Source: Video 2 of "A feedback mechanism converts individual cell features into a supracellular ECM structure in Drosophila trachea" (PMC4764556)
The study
The authors use the Drosophila embryonic tracheal system to study how epithelial cells and the chitin-rich extracellular matrix lining the inside (apical side) of the tubes relate to each other. They compare F-actin and chitin in wild-type and mutant embryos, concentrating on the main tracheal branch, the dorsal trunk.

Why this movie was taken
To follow tracheal F-actin live in a Blimp-1 mutant embryo, for comparison with a similar wild-type movie. Blimp-1 is an ecdysone response gene encoding a transcription factor, and the authors chose it to examine the contribution of chitin deposition. The embryo carries btl::MoeGFP, an F-actin reporter in tracheal cells. It is a single panel in lateral view, shown in inverted grey, so darker appears to mean more signal. The methods give confocal Z stacks every 5 min for 2-3 h, in stage 14-17 embryos; this file has 22 frames. No clock, labels or scale bar are visible in the two frames seen. The large tube is presumably the dorsal trunk, but it is not labelled.

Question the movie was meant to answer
How is F-actin distributed and arranged in tracheal cells over time in a Blimp-1 mutant embryo?

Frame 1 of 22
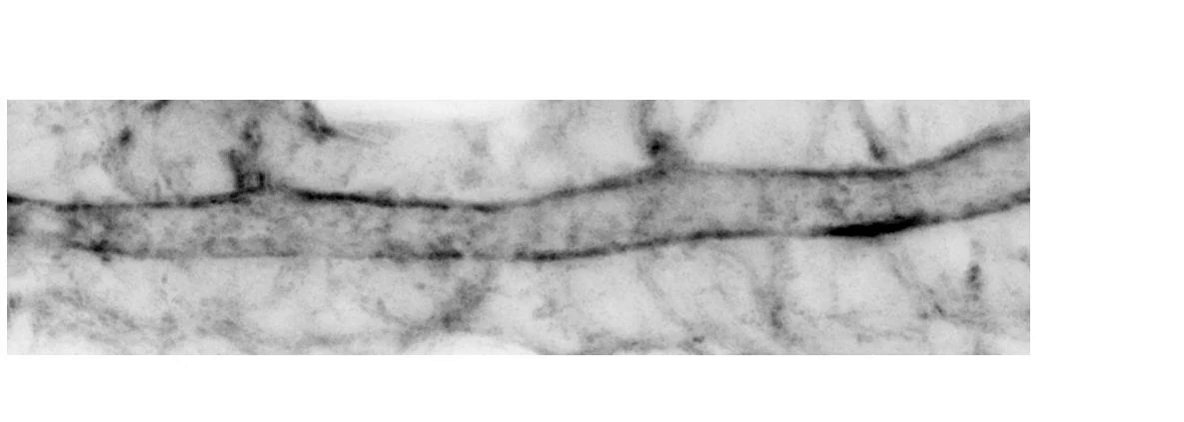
The dorsal trunk, the main airway of the embryonic trachea, is a tube made of a single epithelial layer whose apical surfaces face the lumen. Its cells secrete a chitin-rich matrix into that lumen. In wild type, other work shows sparse actin clusters in the apical cortex at stage 14, many small clusters at stage 15, and circumferential cables by stage 16 (PMC10808230); these match the taenidia, the cuticle ridges that help airways stay open (PMC10597583). Blimp-1, acting downstream of ecdysone, is thought to influence chitin deposition, so its loss tests whether a defective matrix also disturbs the actin of the cells that made it.

Here the tube (presumably the dorsal trunk) is already continuous but still slender, with side branches joining it, so its basic architecture has formed without normal Blimp-1 function. MoeGFP is strongest along the two tube margins, probably because the apical cortex is seen edge-on there, and at branch bases, where F-actin outlines a small box-like profile, possibly a narrow lumen. One stretch of the margin opposite the branch bases is especially actin-rich, for reasons a single frame cannot settle. Across the tube's face the reporter is patchy and granular, with no regular transverse rings. At this slender stage rings would not yet be expected, so their absence says nothing so far about the mutation.

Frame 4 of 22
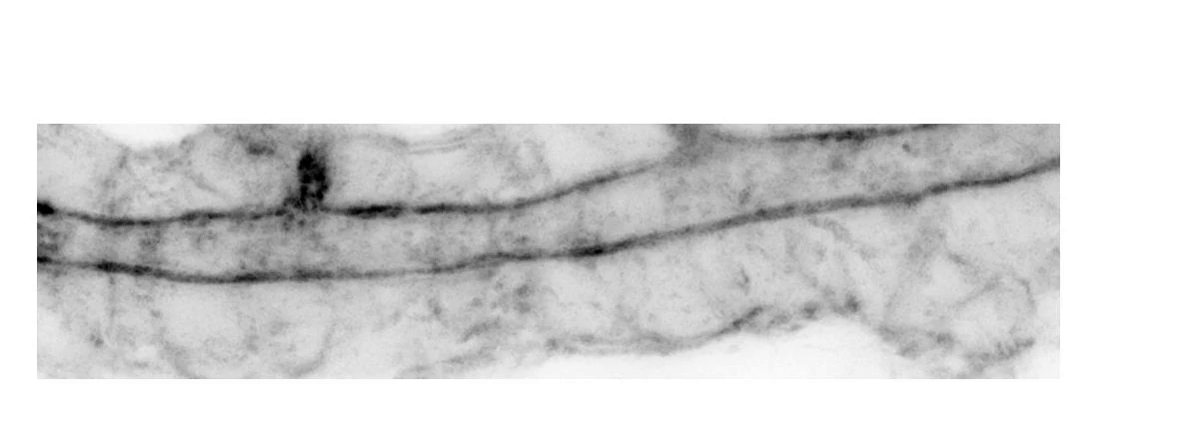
The dorsal trunk begins to widen slightly while its cells redistribute cortical F-actin, over roughly 15 min if stacks were taken every 5 min. Between its narrow sites the tube gains about a sixth in width, whereas the waist between the two branches stays the same. The actin-rich stretch opposite the branch bases shrinks stepwise and has merged into the rest of the margin by now, so it was probably a transient local accumulation, or a fold seen edge-on that has since turned. The margin below the first branch, faint at first, is now a continuous line. The embryo is shifting, so some of this evening-out, and of the small gain in width, may reflect the plane sampled.

At that branch base, the box-like profile gives way to a dense, granular F-actin mesh. That weakens my reading of it as a narrow lumen; it may be the branch's apical cortex seen at a changing angle.

Across the trunk's face, MoeGFP stays patchy and granular, with a few broad, irregular transverse bands, perhaps cell contacts. Regular rings are still absent, but this short interval cannot separate immaturity from a mutant defect.

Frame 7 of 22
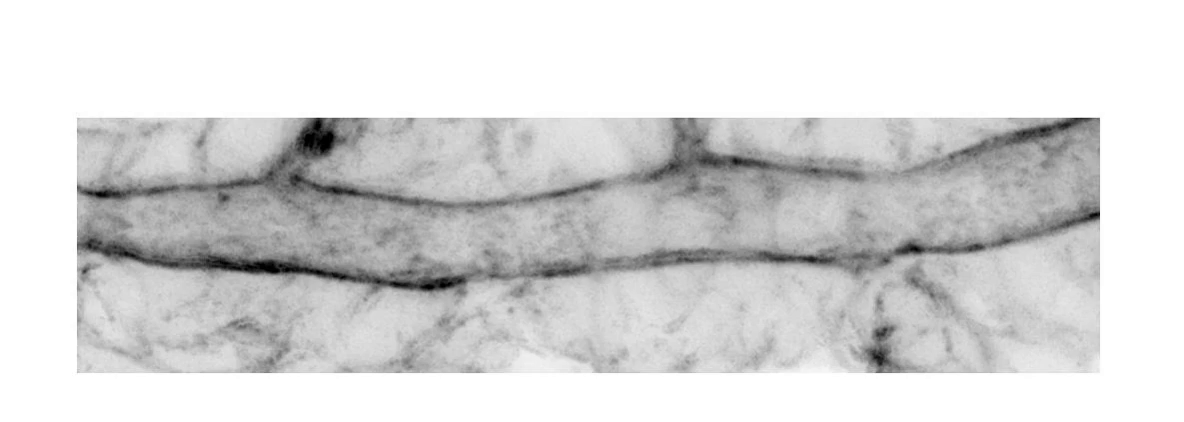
The dorsal trunk is widening. The distance between its actin-rich margins grows in each frame, by about a third near the first branch and a quarter near the second, and the narrower stretch between the two branches broadens by about half. Dorsal trunk tubes expand in diameter from stage 14 as a burst of luminal secretion builds a chitin matrix (PMC2276865), and the trunk in the wild-type movie widens steadily too, so real expansion is the likeliest explanation. The moving embryo may add to it by bringing a fuller cross-section into the projection.

At the first branch, the dense mesh resolves into two parallel F-actin walls, then a junction flaring into the trunk, with a dense spot farther along the branch. This restores the narrow-lumen reading that I doubted last time.

The margin opposite the branches splits locally into fine lengthwise strands, probably folds or cortices of adjacent cells seen obliquely. Across the trunk's face the broad bands fade into fine, patchy texture except near the second branch, where pale and denser blocks still alternate. These probably mark cells with different actin content and are not rings.

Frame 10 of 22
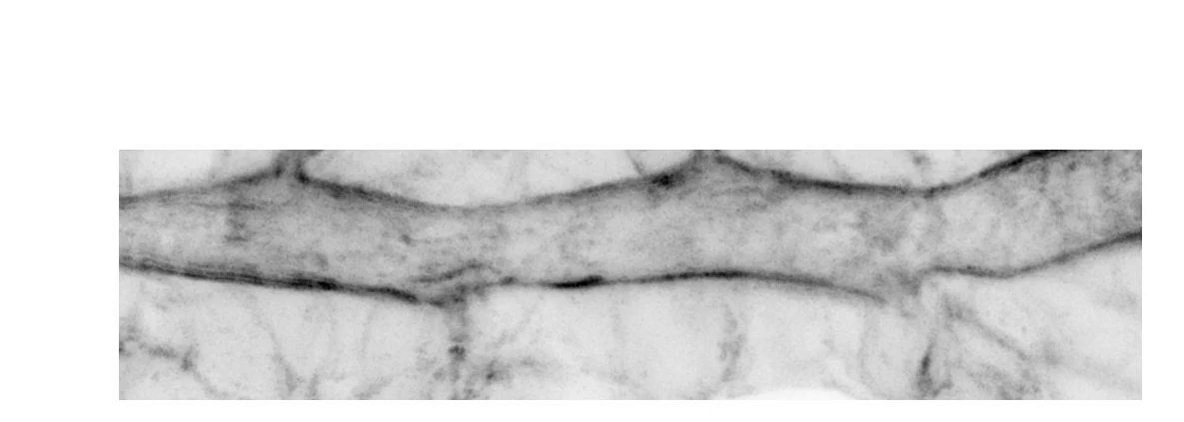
The dorsal trunk keeps widening, though more slowly. The gap between its actin-rich margins grows by a further seventh or so around the first branch and slightly less around the second, while the waist between them hardly changes. Because the gain runs along both segments and persists while the embryo shifts back and forth, real diameter growth is likelier than a change of section, though rotation may still contribute. Luminal secretion and matrix swelling could drive it, as the trunk in the wild-type movie also widens throughout. Losing Blimp-1 therefore does not prevent expansion here.

On the margin opposite the branches, a stalk studded with F-actin spots becomes clear where the edge is kinked and interrupted, so this is probably another branch opening into the trunk. Beside it the margin separates into several parallel lengthwise strands, and faint streaks with the same orientation lie on the trunk's face, strongest in the segment of the first branch. These could be folds, cell borders or cortical bundles. MoeGFP still shows no regular transverse rings. A wild-type trunk that is still expanding also lacks them, so this is not yet a difference.

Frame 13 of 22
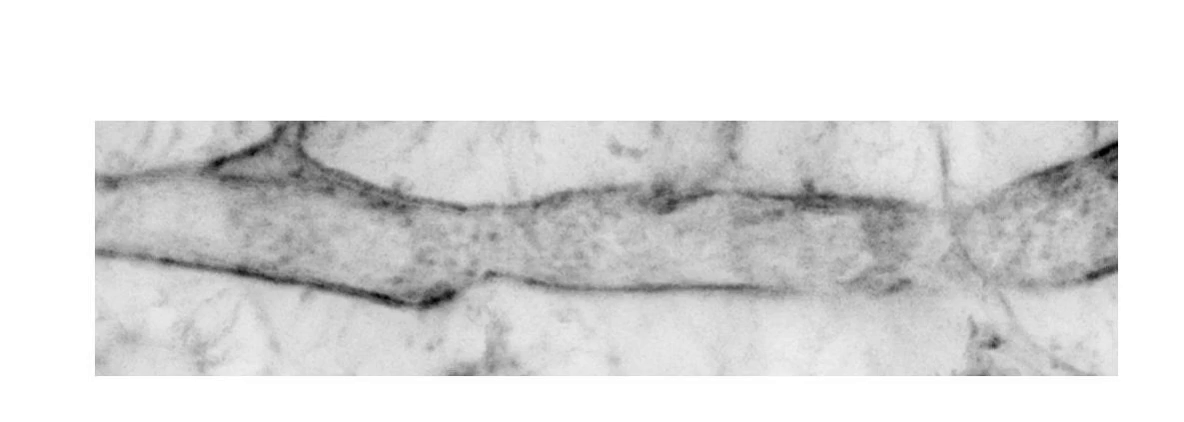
The dorsal trunk cells now show cortical F-actin as fine granules across the tube's face, where frame 10 still had faint lengthwise streaks. Similar granules were present in the earliest frames; in the segment of the second branch they had become sparse and are distinct again by frame 12. They could be clusters like the actin nanoclusters that, in wild type, cover the apical cortex and later fuse into circumferential cables (PMC10808230), so granules alone are not a mutant feature. Here they are not aligned into transverse rings. A broad denser patch near the far junction, and a sharp step in actin level beneath the first branch, look like cells richer in actin meeting poorer neighbours, not rings.

Widening is uneven: the trunk is at least as wide at the first branch but narrower at the second. That second branch base drops out of view within one frame, as does the stalk's connection on the opposite margin, and the trunk's margins fade there, so the embryo has probably rolled or the depth sampled has changed. The local narrowing is therefore weak evidence that growth has stopped. A fine process crosses the faded junction and continues past both margins, so it probably overlies or underlies the trunk.

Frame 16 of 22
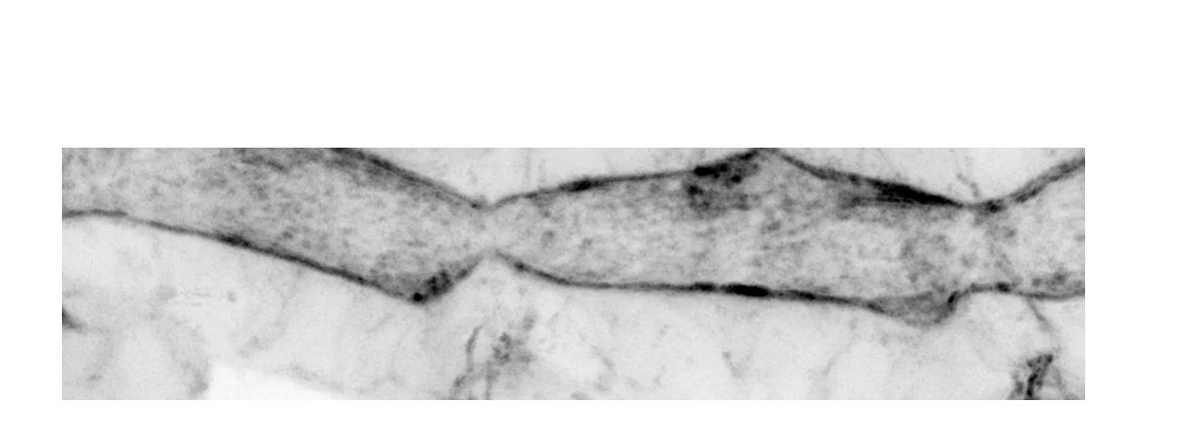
The trunk cells' cortical F-actin takes on a stronger lengthwise grain. The granular texture gives way to short streaks, first bold below the first branch in frame 15, then finer but spread over most of the tube's face. A weak lengthwise bias was already present earlier; now it is clearer in both segments. The wild-type movie shows no comparable bias: its cortex goes from no preferred direction to transverse rings. The streaks could therefore reflect cortex that fails to align around the circumference. Fine apical folds could also produce them.

The trunk also becomes beaded. The neck past the first branch narrows stepwise by about a quarter, while the tube widens again around the second branch. These necks are probably fusion-cell sites between metameres. The intervening segment does not shorten, which argues against simple lengthwise compression. In other mutants, disturbed chitin synthesis or assembly leaves trunks locally constricted and dilated (PMC3691276), so an abnormal matrix is a plausible cause here.

The second branch base returns with a dense F-actin patch, so its disappearance in frame 13 was a viewing effect; rolling may exaggerate the bulges too.

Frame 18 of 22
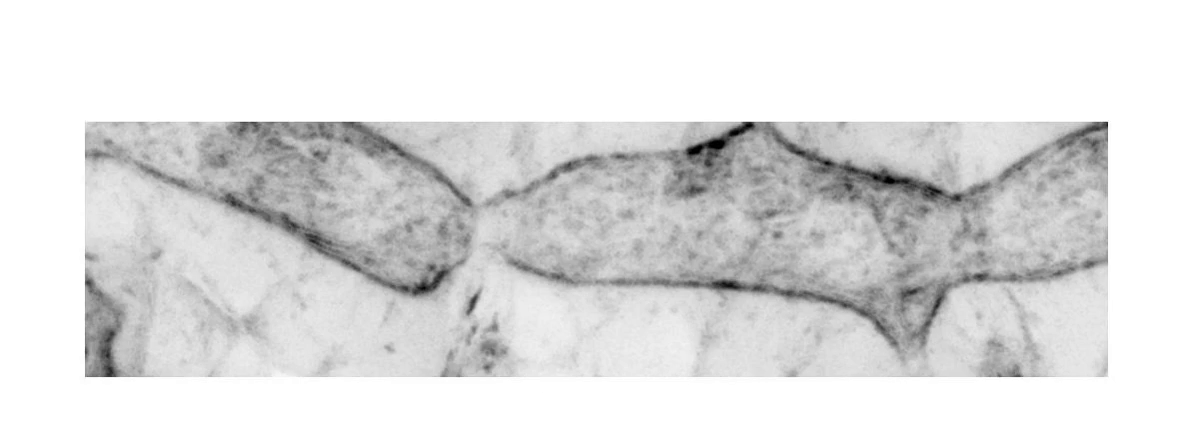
The trunk cells' cortical F-actin loses most of its lengthwise grain. In frame 17 streaks are still strong in the first segment but mix with granules and tilt obliquely before the first neck; now they form a tangled mesh around paler patches. The strong order I described at frame 16 therefore looks transient, not a settled alternative to rings. Transverse rings are still absent, consistent with a cortex that fails to organise around the circumference, though stage and focal depth could contribute.

On the margin opposite the second branch, near the far neck, a shallow bulge opens within one frame into an actin-lined funnel continuous with the trunk. This supports a side branch there; such abrupt exposure suggests rolling, not new outgrowth.

The trunk just past the first neck broadens by about a sixth while the neck itself hardly changes, sharpening the beading. The neck is poor in MoeGFP, and the first segment now ends there in a rounded actin outline. Its fusion cells may carry less cortical actin, or the constricted site may lie out of the sampled depth.

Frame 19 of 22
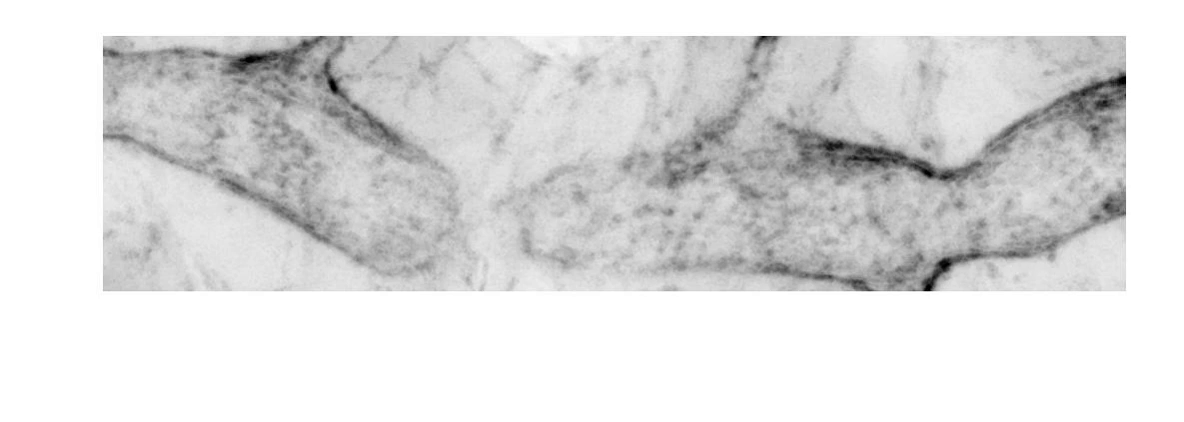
The dorsal trunk's segments now look separated at the first neck, but this is more likely a change in the depth sampled, on top of a real constriction, than a break. In frame 18 the margins converged there on a thin waist; now each segment ends in a faint, rounded contour with almost no MoeGFP between them. The neighbouring margins fade as well, as expected if the section grazes the bulges and misses the constricted fusion site. The second neck keeps its width and continuity, and the first branch base returns with two actin-rich walls opening into the trunk, so the embryo has moved again.

The parallel strands on the first segment's margin largely merge, which favours folds or cortex seen obliquely there. The dense, stranded F-actin patch between the second branch and the second neck, by contrast, has persisted for several frames while the embryo moved. The wild-type trunk keeps a similar actin-rich stretch beside an upper branch, so this is probably a normal feature of the cells at the branch base and not a mutant defect.

Across the tube's face, the cells' tangled F-actin mesh becomes more granular. The puncta form loose clusters but no regular transverse rings, so circumferential order remains undetected.

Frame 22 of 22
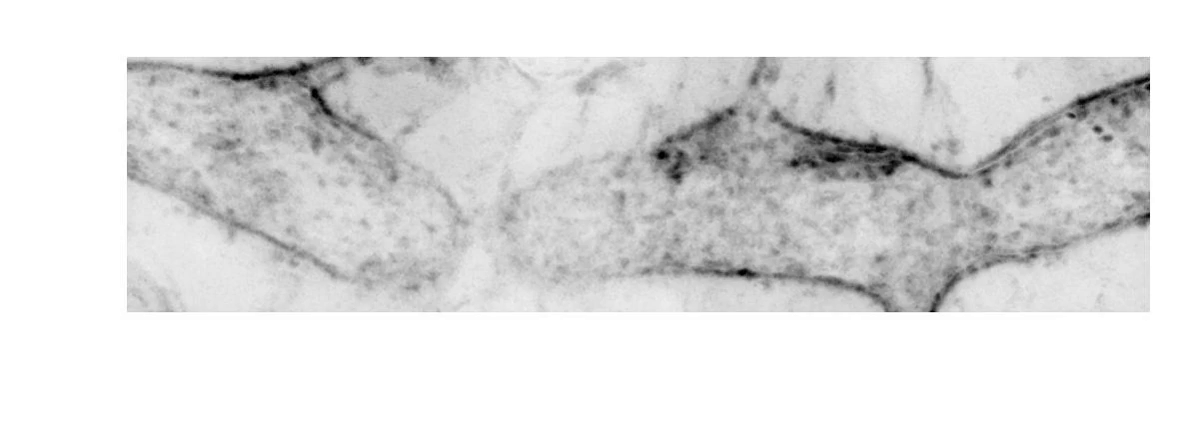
The trunk cells end the movie with cortical F-actin still in scattered granules across the tube's face. Frame 19's loose clusters spread into a finer, more even speckle, and no regular transverse rings appear. Over roughly 105 min, if stacks were 5 min apart, granules, lengthwise streaks and mesh have replaced one another without settling. In the wild-type movie, granular cortex turned into transverse rings once the trunk had widened about 1.6-fold; this trunk has roughly doubled in width without them. This fits a cortex that does not build circumferential order without Blimp-1, perhaps because the chitin matrix is abnormal, although the two embryos' stages are not matched.

Beyond the second neck, a few compact F-actin-rich spots stand out beside the margin, most clearly in the last frame. They may be actin-coated vesicles or cortical foci; one frame cannot show their fate.

The second branch joins the trunk at frame 20, is lost at 21 and partly returns with dense shoulders, again indicating changing depth. The first neck, however, stays faint throughout, and the gap between the two rounded segment ends is narrower at the close, so a real constriction probably contributes, while a break remains unsupported.

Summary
The dorsal trunk is an epithelial tube whose cells carry a cortical F-actin network beneath the apical surface and secrete a chitin-rich matrix into the lumen. In wild type, other work shows small actin clusters fusing into circumferential cables by stage 16 (PMC10808230), matching the taenidia. In this Blimp-1 mutant embryo, the trunk is continuous, branched and slender at the start. Times assume 5 min per frame. Its segments widen through most of the movie, fastest up to about 45 min (frame 10), and end about twice as wide. The wild-type trunk widens too, so this is probably real expansion, with embryo movement adding noise. Its face is patchy and granular at first, with a weak lengthwise bias. Granules are distinct by 55-60 min (frames 12-13), a lengthwise grain peaks at 70-80 min (frames 15-17), a tangled mesh follows at 85 min (frame 18), and granules prevail at 90-105 min (frames 19-22). Meanwhile the first neck widens until about 55 min, then narrows back to its starting width, so the smooth tube becomes beaded. No arrangement settles into rings.

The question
F-actin, reported by MoeGFP, stays strong along the trunk margins and often at branch bases, probably because the apical cortex is seen edge-on there; a dense patch beside the branch base also occurs in wild type. Across the tube's face it remains granular, with a lengthwise bias that strengthens and then fades. I detect no regular transverse rings in any frame. In the wild-type movie the same kind of granular cortex turns into clear rings in the last few frames, after the trunk has widened about 1.6-fold; this trunk widens more without them. This supports a failure of circumferential order without Blimp-1, but one embryo of unknown stage, with changing focal depth, does not prove it: rings could still form after the movie ends. Without a chitin signal, it also cannot show whether defective matrix causes the disorder. In the kkv mutant (chitin synthase) movie, the authors describe rings that form and then dissociate, so losing chitin synthesis and losing Blimp-1 may not have identical effects.

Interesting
1. The trunk becomes beaded: its first neck narrows (frames 13-18), then loses nearly all MoeGFP (19-22). The corresponding site in the wild-type movie widens with the rest of the tube. Mutations affecting chitin also leave tubes locally constricted and dilated (PMC3691276), so fusion sites may yield differently when the matrix is abnormal. I am fairly sure of the beading and unsure of its cause; a break is unsupported. Full Z stacks with a fusion-cell marker, membrane marker and chitin probe would test this.

2. A lengthwise actin grain peaks at frames 15-17 and weakens from frame 18, above a weaker bias seen from the start. Wild type shows no such bias before its rings. Cortical actin may align along the tube when circumferential cues are weak, or apical folds may mimic alignment. My confidence is moderate for the pattern and low for the cause. Faster imaging with a membrane marker, measuring orientation in stage-matched embryos, would separate these.

3. Compact F-actin spots lie beside the margin beyond the second neck (frame 22). They could be actin-coated vesicles, perhaps tied to secretion or uptake, or cortical foci. My confidence is low. Fast imaging with endosomal and secretory markers would reveal their identity and movement.

